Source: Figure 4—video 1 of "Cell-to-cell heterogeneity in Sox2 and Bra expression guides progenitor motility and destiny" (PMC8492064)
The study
The authors electroporate quail embryos at about stage HH5 to raise or lower the transcription factors Sox2 (known for neural specification) and Bra (known for mesoderm specification) in cells of the progenitor zone (PZ), at the posterior end of the embryo, and follow the cells live. The PZ supplies cells to the neural tube and the presomitic mesoderm.

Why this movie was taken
It is part of the overexpression experiments. Three embryos are shown side by side in ventral view of the posterior region: Bra overexpression (Pcig-Bra) left, control (presumably empty Pcig vector) middle, Sox2 overexpression (Pcig-Sox2) right. GFP (green) marks electroporated cells, over bright field (called blue in the caption, grey in the frames). The caption mentions yellow cell tracks; none are evident in the first and last frames. The PZ is set as the reference point, so its own displacement is removed. Widefield, 10x objective, in-focus pixels selected from 10 Z levels, one image every 6 min according to the methods; no clock or scale bar is visible.

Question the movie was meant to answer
Does overexpressing Bra or Sox2 change how PZ cells move, compared with control?

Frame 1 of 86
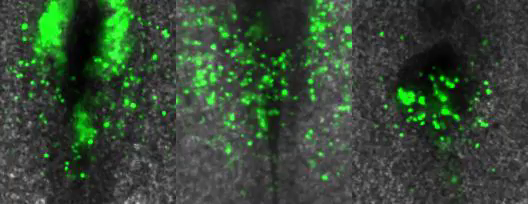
In the quail progenitor zone, at the tail end of the elongating embryo, cells contribute to both the neural tube and the presomitic mesoderm. In bird embryos generally, cells that stay in the epithelial midline tend to join the neural tube, while those that leave and become mesenchymal spread into the paraxial mesoderm on either side. Many progenitors co-express Sox2 and Bra, and the experiment asks whether tipping that balance changes how they move: Bra might promote exit, Sox2 retention. Because the progenitor zone is held fixed, movement will be seen relative to it.

All three embryos already express GFP, so the constructs have had time to act. In the Bra embryo, labelled cells form two dense bands flanking the dark, thick axial tissue, probably presomitic mesoderm, with a smaller midline group further posterior and scattered cells laterally. Control cells occupy both the midline and the flanks. Sox2 cells mostly cluster around the midline, with few lateral ones. This fits the expected biases, but unequal electroporation could produce the same starting pattern, and GFP reports which cells took up plasmid rather than their fate. One still frame cannot show movement, so the test is where these cells go next.

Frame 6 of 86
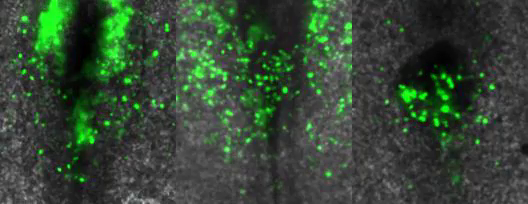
Over these roughly 12 minutes (each image is held for three frames, so the real steps are 6 min apart), the progenitor zone mostly rearranges locally, and wholesale redistribution has not occurred. In the Bra embryo, several posterior and lateral cells edge away from the midline, as expected of cells dispersing as mesoderm, while the midline group and flanking bands largely stay in place. Control cells exchange neighbours most obviously: clumps on one flank and near the axis loosen and regroup, suggesting active mixing, although changing focus may also alter which cells are resolved.

The Sox2 midline cluster nearly keeps its arrangement, with individual cells recognisable throughout. This could reflect cohesive, epithelial-like behaviour, but I am guessing, since no adhesion marker is shown. Some of its few lateral cells shift toward the head relative to the zone; because the zone is held fixed, its posterior advance could produce that shift without forward crawling. The differences fit the predicted biases, but two image steps are too few to establish them.

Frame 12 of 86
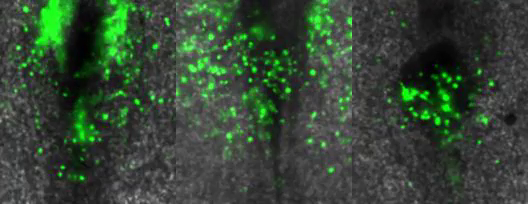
Bra cells separate at the tailward end of the midline group over about 12 minutes, where a short row of distinct cells now lies on both sides of the axis. This could be the first step of leaving, but none has yet moved far. A thin oblique streak also links the front of the group to one flank. It looks like a stream of exiting cells, yet the cells at its outer end slide headward with the flank and show no measurable outward travel, so a faint arm of the midline group lined up with passing mesoderm is likelier. With the zone held fixed, cells already lateral are probably being left behind as it advances.

Control cells keep mixing: the midline patch opens into more separate cells but stays at the axis, while many flank cells move headward.

The Sox2 cluster again barely rearranges; most cells keep the same neighbours. This strengthens the reading of low relative motility, but does not tell us whether adhesion, epithelial state or tissue geometry holds them there.

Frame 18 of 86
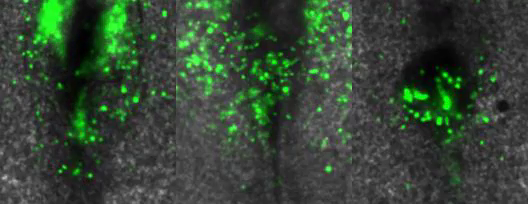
The progenitor zones mainly keep local order while the tissue beside them falls behind. In the Bra embryo, both dense flanking bands and several isolated lateral cells shift headward without moving outward, and the bright part of the bands shortens from its tailward end; probably the zone is advancing past mesoderm that has already left it. At the posterior midline, one cell at the edge of the small group steps about 25 µm sideways in these 12 minutes, but the larger midline group persists. The oblique streak fades without a file of cells reaching the flank, as expected if it was a chance alignment or a focus effect.

Control cells continue swapping positions, the axial patch regrouping while the flank clumps slide headward, consistent with mixing plus tissue flow.

Sox2 midline cells again largely keep their neighbours. Two central cells now merge into one elongated signal, which may be close packing or optical overlap. Overall, Sox2 retention looks consistent, whereas Bra-driven exit remains unproven.

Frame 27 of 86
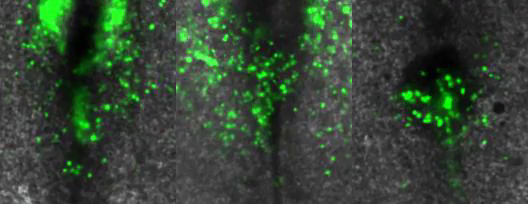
Progenitors keep rearranging locally over about 18 minutes, and some labelled cells appear to divide. In the Bra embryo, one bright, round cell well out in the flank becomes a closely spaced pair that persists; in the control, an isolated posterior cell does the same within one 6-min step, and its two halves then separate to about 40 µm. Both look like mitoses, the control one most clearly, though overlapping neighbours could also resolve this way. Proliferation may therefore change cell numbers without any migration.

Bra cells show no clear net exit: the midline group and flanking bands persist, and two isolated lateral cells approach each other and drift slightly toward the midline. Outward dispersal is thus not uniform, and tissue flow could explain this drift.

Control cells again exchange positions most freely. Posterior cells resolve into an axial column and a looser group beside it, while flank cells line up obliquely.

Sox2 midline cells shift only slightly, most keeping the same neighbours. The central elongated signal becomes a compact body with a thin strand headward of it, more like several packed or overlapping cells than one long cell.

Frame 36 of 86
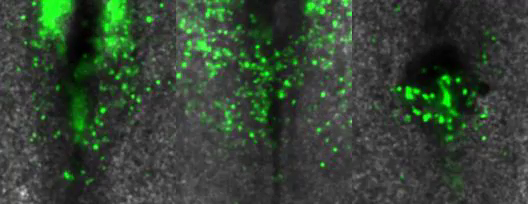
Progenitors in the Bra and control embryos become more dispersed over about 18 minutes, while Sox2 progenitors stay together. In the Bra embryo, the posterior end of the midline group gives way to a loose chain of separate cells just beside it, and the midline signal becomes more diffuse. This is evidence for a local sideways step: one bright cell at that edge can be followed to about 15 µm farther from the midline than in frame 12. It stays level with the zone and does not drop back with the flank, so it has not joined the mesoderm. The smallest, most posterior group regroups, some cells drawing together as others stay apart, so Bra cells do not all leave. A focus change could also blur the midline.

Control progenitors loosen from their axial column, and scattered cells now occupy more of the space between axis and flanks. The elongated flank clump shortens, sheds neighbours and shifts headward, consistent with motile mixing plus tissue flow.

Sox2 cells again largely keep their neighbours, while the few lateral cells drift headward. The central strand and body join again into one long signal, as packed or overlapping cells would.

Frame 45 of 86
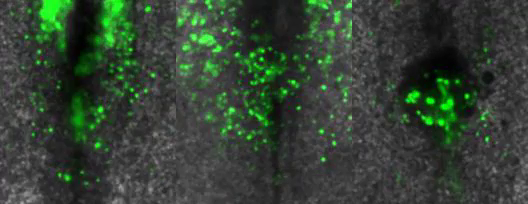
Sox2 progenitors stay inside the dark tissue over about 18 minutes, while their signal shifts from a clump on one side to the midline. The side clump shrinks and dims without its cells crossing to the axis, and the central cells line up into a midline column about 170 µm long, with a thin strand leading to a compact body. The darkest tissue extends tailward alongside them and does not round up, so more of the group now lies within it. Cells lining up along a lengthening midline would fit neural-type tissue, but this is a guess, and depth changes could also dim the side clump.

Control progenitors keep reorganising: the axial population separates into a rounded headward group and a looser tailward one, while flank cells gather into new clumps. This is neighbour exchange without emptying of the axis.

In the Bra embryo, lateral cells again slide headward and slightly toward the midline. The chain beside the midline persists but goes no further outward, so the cells that stepped aside are not yet dispersing. The diffuse midline signal and the posterior group also remain.

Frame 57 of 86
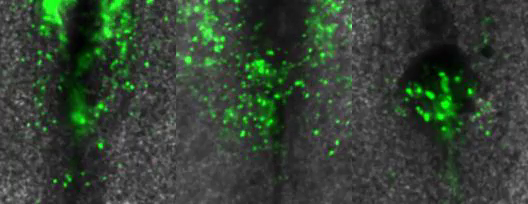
Control progenitors give the clearest view of exit over about 24 minutes, which shows that leaving the axis needs no added Bra. A thin oblique file of cells comes to link the axis with one flank, and a small cell at its outer part can be followed from beside the midline, moving about 20 µm outward in this interval and headward as it goes. It is probably entering the presomitic mesoderm, though position alone does not give its fate. The loose headward axial group meanwhile gathers into a bright clump late in the interval. Flank cells continue headward, consistent with tissue left behind by the advancing zone.

Bra progenitors do not empty the midline: its signal brightens into a compact spot at the tailward end, the neighbouring chain thins without clear outward travel, and the small posterior group loosens. Cells in the lateral bands still slip headward.

Sox2 cells stay inside the dark tissue. The side clump resolves into separate, dimmer cells, while the headward strand straightens and joins the central body as a continuous midline column. Retention with local rearrangement toward an axial line fits this.

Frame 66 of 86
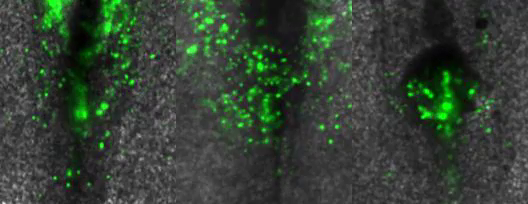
Control progenitors divide between staying and leaving over about 18 minutes. The small cell followed along the oblique file stops moving outward and now slides headward about 30 µm with the flank, as expected of a cell that has joined mesoderm left behind by the zone. The brighter cells nearer the axis remain beside it, so the file is not a general outflow. At the axis, the bright headward clump opens into a rounded group of separate cells, and tailward cells gather into a short column along the midline.

In the Bra embryo, the midline signal persists as a compact spot with a brighter streak headward of it. Just beside it, a remaining cell of the chain closes up on its bright neighbour, so the pair there is better explained by cells drawing together than by division. Both flanks shift headward and slightly to the same side, which is tissue sway or alignment and not dispersal.

Sox2 cells stay clustered around a bright midline column, with side cells lining up in short chains. This supports retention with local shuffling, probably within cohesive tissue.

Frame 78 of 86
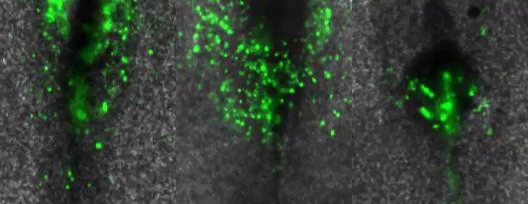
Control progenitors keep mixing and now fill in the space between their two axial groups over about 24 minutes. The tailward column breaks up into a broader patch, while the headward group spreads toward one flank until the labelled field is nearly continuous from axis to flank. This fits neighbour exchange with some sideways spread; most of these cells cannot be followed one by one through the crowd.

Sox2 progenitors remain confined to the dark tissue, around their midline column. Cells on one side gather into two short, parallel rods angled toward the midline, which persist once formed. They are probably elongated or tightly packed cells in a cohesive, epithelial-like tissue, though this is a guess without membrane or adhesion markers.

Bra progenitors still do not empty the midline, where the compact spot becomes more diffuse, and the small posterior group persists. The cells of the former chain close onto one bright signal beside the axis, which keeps its distance from the midline. Another cell farther tailward also keeps level with the zone. Cells that stepped aside are thus being carried along with it, probably as residents of its edge.

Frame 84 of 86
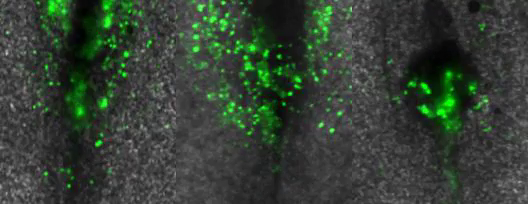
Control progenitors keep exchanging neighbours, and over about 12 minutes their labelled field loosens again. A sparser gap reopens between the headward and tailward groups, so the near-continuous field was a passing arrangement; the tailward midline cells blur into a diffuse patch, perhaps by moving deeper or out of focus. Beside the axis, one elongated cell is replaced by two close, round ones, possibly a division.

Sox2 progenitors still do not leave the dark tissue, but their two rods shorten into lobed clumps, the lower one gaining a small cell on its midline side. This makes packed cells likelier than single elongated ones, and it shows that retained cells still shift locally.

Bra progenitors keep their compact midline spot and small posterior group, while lateral cells slip headward. An isolated posterior cell regains a small neighbour that has been visible there on and off before, so a focus change is likelier than division. Continued midline occupancy again gives no support for wholesale Bra-driven exit in this embryo.

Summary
Progenitors at the quail tail end either stay in the advancing zone or leave it for presomitic mesoderm, where they fall behind. With the zone held fixed, falling behind appears as headward drift. The 86 frames hold 29 images, each shown three times, so at 6 min per image the movie covers about 2.8 h. The control is the H2B-GFP embryo of Figure 3—video 3, where the unfixed zone advances about 65 µm/h. Lateral cells in the Bra and control embryos drift headward at roughly 30-60 µm/h, fastest far from the axis, so much of that drift is the zone moving on. The dense Bra flanking bands slip headward out of view, and their signal falls by about 60%.

Control progenitors exchange neighbours throughout without emptying the axis. One cell beside the midline can be followed about 60 µm outward between frames 39 and 84, ending in the headward-moving flank.

Sox2 cells stay in dark midline tissue. A clump on one side shrinks and dims while central cells line up into a midline column about 170 µm long.

Bra cells form a loose chain beside the midline by about 1.2 h. A cell at its tailward edge moves about 25 µm out, then keeps pace with the zone. A diffuse midline signal and a small posterior group persist to the end. Graded retention and exit is the model I used; the movie shows positions, not fates.

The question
Partly. Sox2 cells differ most clearly from control: they remain at the midline and rearrange less. Neighbouring axial cells shift relative to each other by about 10 µm in 30 min, against about 22 µm in the control, though crowding in the control probably inflates its value through mistaken links. This fits Sox2 favouring retention. Bra is less clear. Its cells lie mostly in the flanks, but they already did in frame 1, and a control embryo in the companion morpholino movie also starts with two flanking bands. Flank cells in the Bra embryo move slightly toward the midline as they pass headward, and the clearest traced exit is in the control. Too few sharp axial Bra cells can be followed, so I cannot say Bra cells move faster or leave more. There is one embryo per condition, labelling differs from the start, no tracks are drawn, and holding the zone fixed mixes crawling with tissue flow. Tracks from several embryos, corrected for tissue flow, are needed.

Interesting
1. The Sox2 signal shifts from a side clump to a midline column while the dark tissue lengthens tailward and its core narrows. Sox2 cells might be elongating or folding a neural-like epithelium. Confidence is low, since the tissue was already dark in frame 1, few side cells visibly cross to the axis, and depth could change brightness. Sections stained for N-cadherin, laminin and actin, compared with empty-vector embryos, would test this.

2. A small Bra group and some cells beside the axis keep level with the zone for most of the 2.8 h while lateral cells fall behind. Some cells with added Bra may therefore remain resident, perhaps because of dose or local signals. I am fairly sure of the one traced edge cell, but not that the posterior group keeps the same cells. Photoconverting the group and measuring Bra and Sox2 protein per cell would test this.

3. Control axial cells repeatedly gather and loosen, while a few leave sideways. This could be active mixing that keeps progenitors exposed to both fates; in chick, presomitic mesoderm pressure on the axis is proposed to promote sideways entry of midline progenitors (PMC11466625). I am moderately sure of the rearrangement, less so of its cause, because focus changes contribute. Confocal nuclear tracking, with and without a myosin inhibitor, would separate motility from tissue flow.

